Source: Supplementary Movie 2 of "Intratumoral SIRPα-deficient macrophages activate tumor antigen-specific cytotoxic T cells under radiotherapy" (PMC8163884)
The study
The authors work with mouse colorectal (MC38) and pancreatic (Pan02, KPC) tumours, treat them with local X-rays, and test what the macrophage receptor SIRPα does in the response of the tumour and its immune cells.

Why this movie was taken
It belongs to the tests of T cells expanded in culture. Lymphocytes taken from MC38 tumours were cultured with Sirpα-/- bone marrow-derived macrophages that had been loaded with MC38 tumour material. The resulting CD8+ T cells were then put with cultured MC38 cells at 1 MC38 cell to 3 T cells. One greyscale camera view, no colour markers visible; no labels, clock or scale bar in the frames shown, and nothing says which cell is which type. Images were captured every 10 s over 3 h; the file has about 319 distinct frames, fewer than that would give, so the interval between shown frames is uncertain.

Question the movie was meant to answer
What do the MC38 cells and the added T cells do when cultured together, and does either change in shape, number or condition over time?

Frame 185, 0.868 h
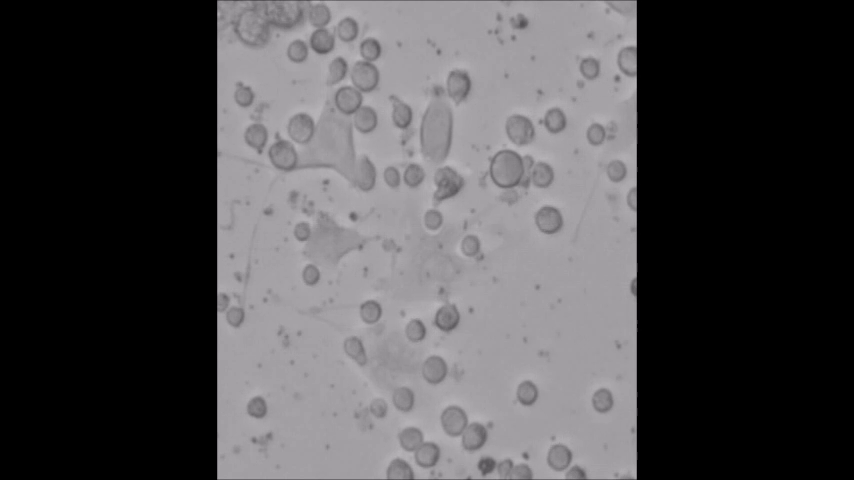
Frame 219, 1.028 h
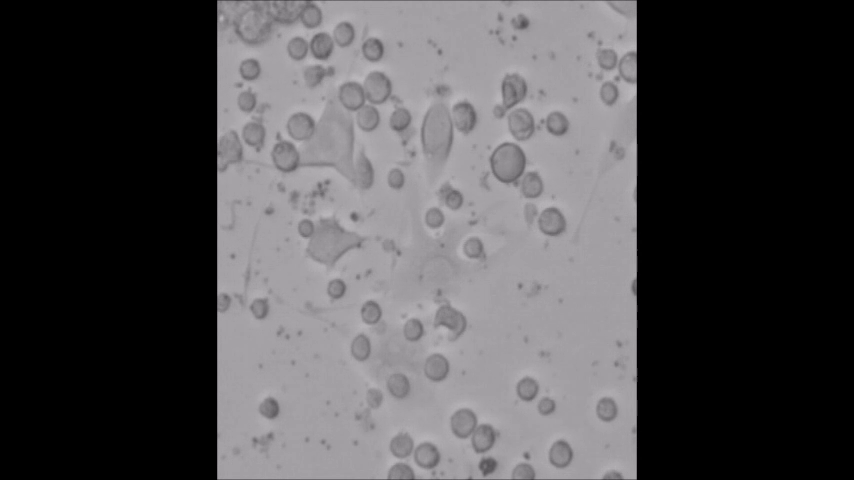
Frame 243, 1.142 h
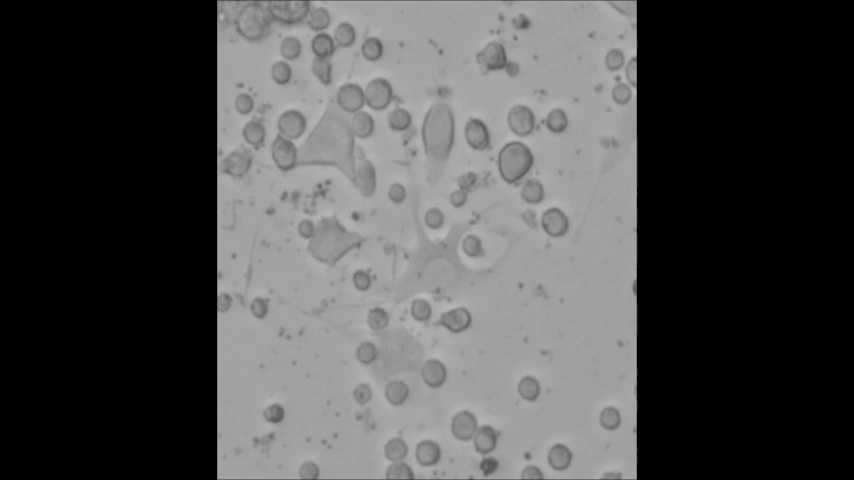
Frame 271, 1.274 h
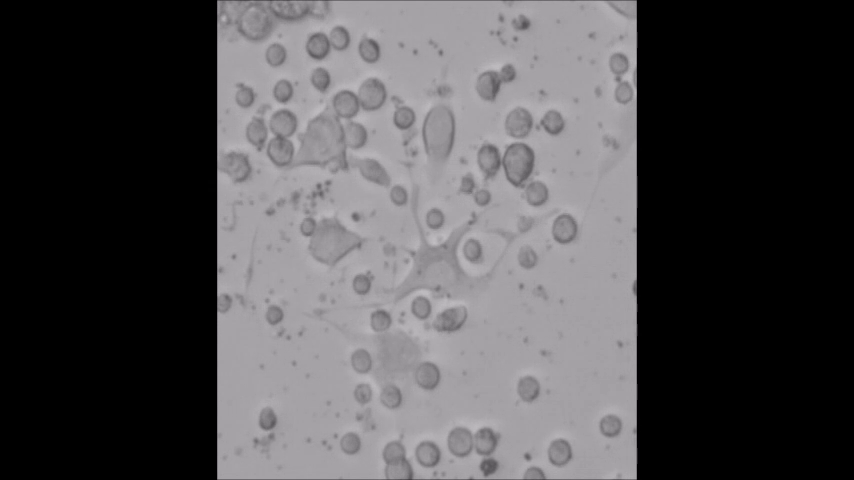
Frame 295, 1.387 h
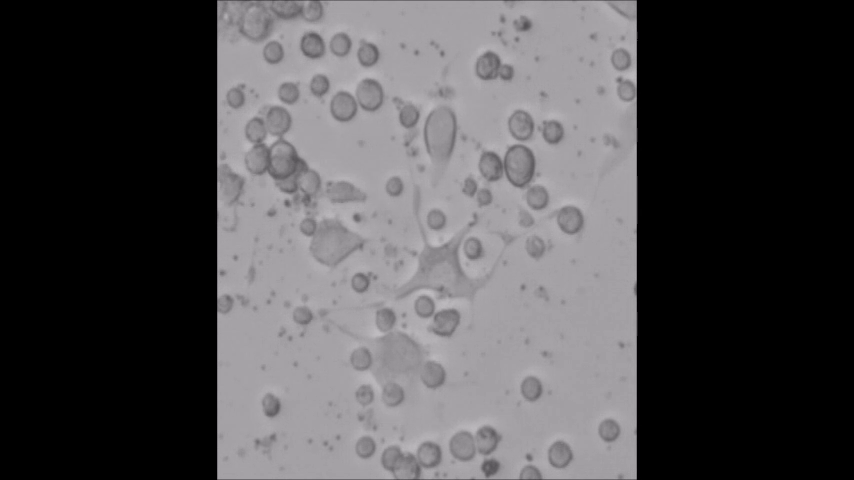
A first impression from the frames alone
Contraction starts at scattered times, but four cells lyse together within about 15 minutes, suggesting two separate steps. Seen: contraction began at different times. The rounded cell contracted at about 0.37 h and recovered, the flat cell at about 0.85 h, the thin cell at about 1.03-1.14 h, and the polygonal cell at about 1.43 h. Their edges then failed between about 1.868 and 2.094 h, despite different neighbours and delays of roughly 0.65 to 1.5 h. The branched remnant and spindle failed later. Established: if each cell ran its own clock from a private lethal hit, lysis times should be spread about as widely as contraction times. Inference: contraction may mark sublethal hits or another stress. A shared event near 1.9 h (soluble factor, osmotic or pH shift, light dose, ATP depletion) may tip already contracted cells into lysis. Four cells are too few to prove synchrony, and the notes treat the whole sequence as one killing process.

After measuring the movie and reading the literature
Four tumour cells rupture closely, perhaps by chance
In a film of tumour cells mixed with T cells, tumour cells shrink and later burst; four of the six scored cells burst within about 15 minutes, but the other two burst much later, and six cells are too few to show whether anything made them burst together.

The controls that could separate a shared trigger from private clocks (T-cell-free, low light, membrane dye, many fields) do not exist here, so what follows concerns timing, not cause.

In this field tumour cells contract, wait and then become pale ghosts. The first reader proposed that contraction is scattered but lysis comes together, so that an event near 1.9 h tips contracted cells over.

The cluster is real: 4 of 6 scored cells fail within 0.255 h, the rounded, flat, thin and polygonal cells at about 1.87-2.12 h, with no splice, focus or brightness step. But 2 of 6, the branched remnant and spindle, last until about 2.48 and 2.69 h in the same medium.

The contrast with contraction is weak. The polygonal cell starts compacting with the thin cell at about 1.1 h; 1.43 h is when its dark rim appears. The rounded cell was round from the start and only briefly shrank and blebbed. Over six cells, contraction SD is 0.31 h and lysis SD 0.34 h. With private delays such a four-cell window arises in 12-20% of simulations or permutations. One choice matters and goes against me: if the spindle's contraction is its definite change at 2.41 h, lysis looks narrower (own-clock P = 0.007; F-test p = 0.078).

Bystander round cells keep their diameter (22.6-22.9 px) through the event, in a measure that registers a 3% enlargement. That argues against general swelling, not against a factor acting only on damaged cells.

The sister movies divide. In movie 1, five of six cells lyse within 0.39 h (P = 0.002 under private clocks), but dropping one late-contracting cell gives P = 0.094, and counting the surviving sixth cell gives F-test p = 0.057. In movie 3 two cells lyse about an hour apart. A local or shared influence is therefore neither shown nor excluded; I favour private clocks at about 65%.

The paper uses the movies to illustrate killing and plots 6 h and 24 h death; Supplementary Fig. 9 concerns T-cell expansion. Two separable stages are already known: rounding to permeabilisation averages about 164 min in B16 cells, death follows accumulated, partly reversible hits, and multiple hitting alone can give burst-like killing in simulation. What would be new, coordinated rupture, is not established. Scoring was by hand and unblinded, and the clock is uncertain.

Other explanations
1. Shared trigger for lysis of damaged cells (soluble factor, pH, ATP, light), about 15%. For: three onsets within 4 min; the spindle scoring above; movie 1, SD contraction 0.59 h against lysis 0.15 h, F = 14.4, p = 0.012, own-clock P = 0.002 (SD) and 0.021 (window). Dropping any one of four cells leaves p = 0.008-0.031. Against: dropping the late-contracting left cell gives F = 2.4, p = 0.245, own-clock P = 0.094; adding the survivor at its minimum of 3.0 h gives F = 4.7, p = 0.057. No clustering in movie 3 (two cells). A general osmotic swelling is disfavoured by a check.
2. Local neighbour effect (a lysing cell or roaming T cell affects adjacent cells), about 12%. For: flat and thin cells are neighbours; in movie 1 companion, central, bottom and left cells fail in sequence at about 2.30-2.55 h. Against: the first cell to fail in the main movie, the rounded one, is not next to the flat cell. No spatial test was made.
3. Cumulative phototoxicity or culture decay driving the timing, about 7%. For: some round cells also become pale ghosts, in a dish imaged every 10 s. Against: ghosts are scattered and mainly after about 2.2 h; they were not counted. No light control.
4. Focus, splice or brightness artefact, about 1%: no step at 1.87-2.12 h.

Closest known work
PMC13670589 (opened, passages), the nearest: B16 melanoma with OT-I CD8 T cells; rounding and later loss of GFP (permeabilisation) scored as two events, mean interval about 164 min, about four hits. Same: two-stage death with a long variable lag. Differs: 48 h, GFP readout, no synchrony test seen. Left as new: only the possible clustering of lysis, which is not established here.
PMC8410835 (opened, passages): reversible sublethal hits; lag from contact to death 1.8 +/- 1.5 h. Same: delayed death, compatible with the rounded cell's recovery. Differs: fluorescent reporters, melanoma and lymphoma.
PMC7386628 (opened, passages): simulated multiple hitting gives delayed, burst-like killing without a shared trigger. Differs: simulation, kills per T cell.
PMC5814191 (opened, passages): CD8 killing of keratinocytes with caspase readout; nothing on synchrony seen.
PMC5570333 (not opened, abstract): BiTE bystander killing, a lead only.
Searches in checks returned no title or abstract on synchronous lysis after asynchronous contraction; the search covers open-access titles and abstracts only.

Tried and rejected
Correction: in a check I paired the lysis times of movie 1's top and left cells the wrong way round; a check repeats the test with top 2.69 h and left about 2.55 h. SDs and F are unchanged, delays become 1.35, 1.30, 1.37, 1.13, 0.17 h, and own-clock P goes from 0.0023/0.026 to 0.0018/0.021. Only a check is used for movie 1.
Splice, focus or brightness step near 1.9 h: none. Common change in bystander size: none (a check returned nothing). The bystander measurement failed for movie 3 and is unstable for movie 1, so it is untested there. Automatic change-points as sole lysis clock: rejected. Movie 1 as proof of a shared event: rejected, since one cell carries it. The right-edge cell is cut by the frame and was not scored. Ghost round cells were seen, not counted.

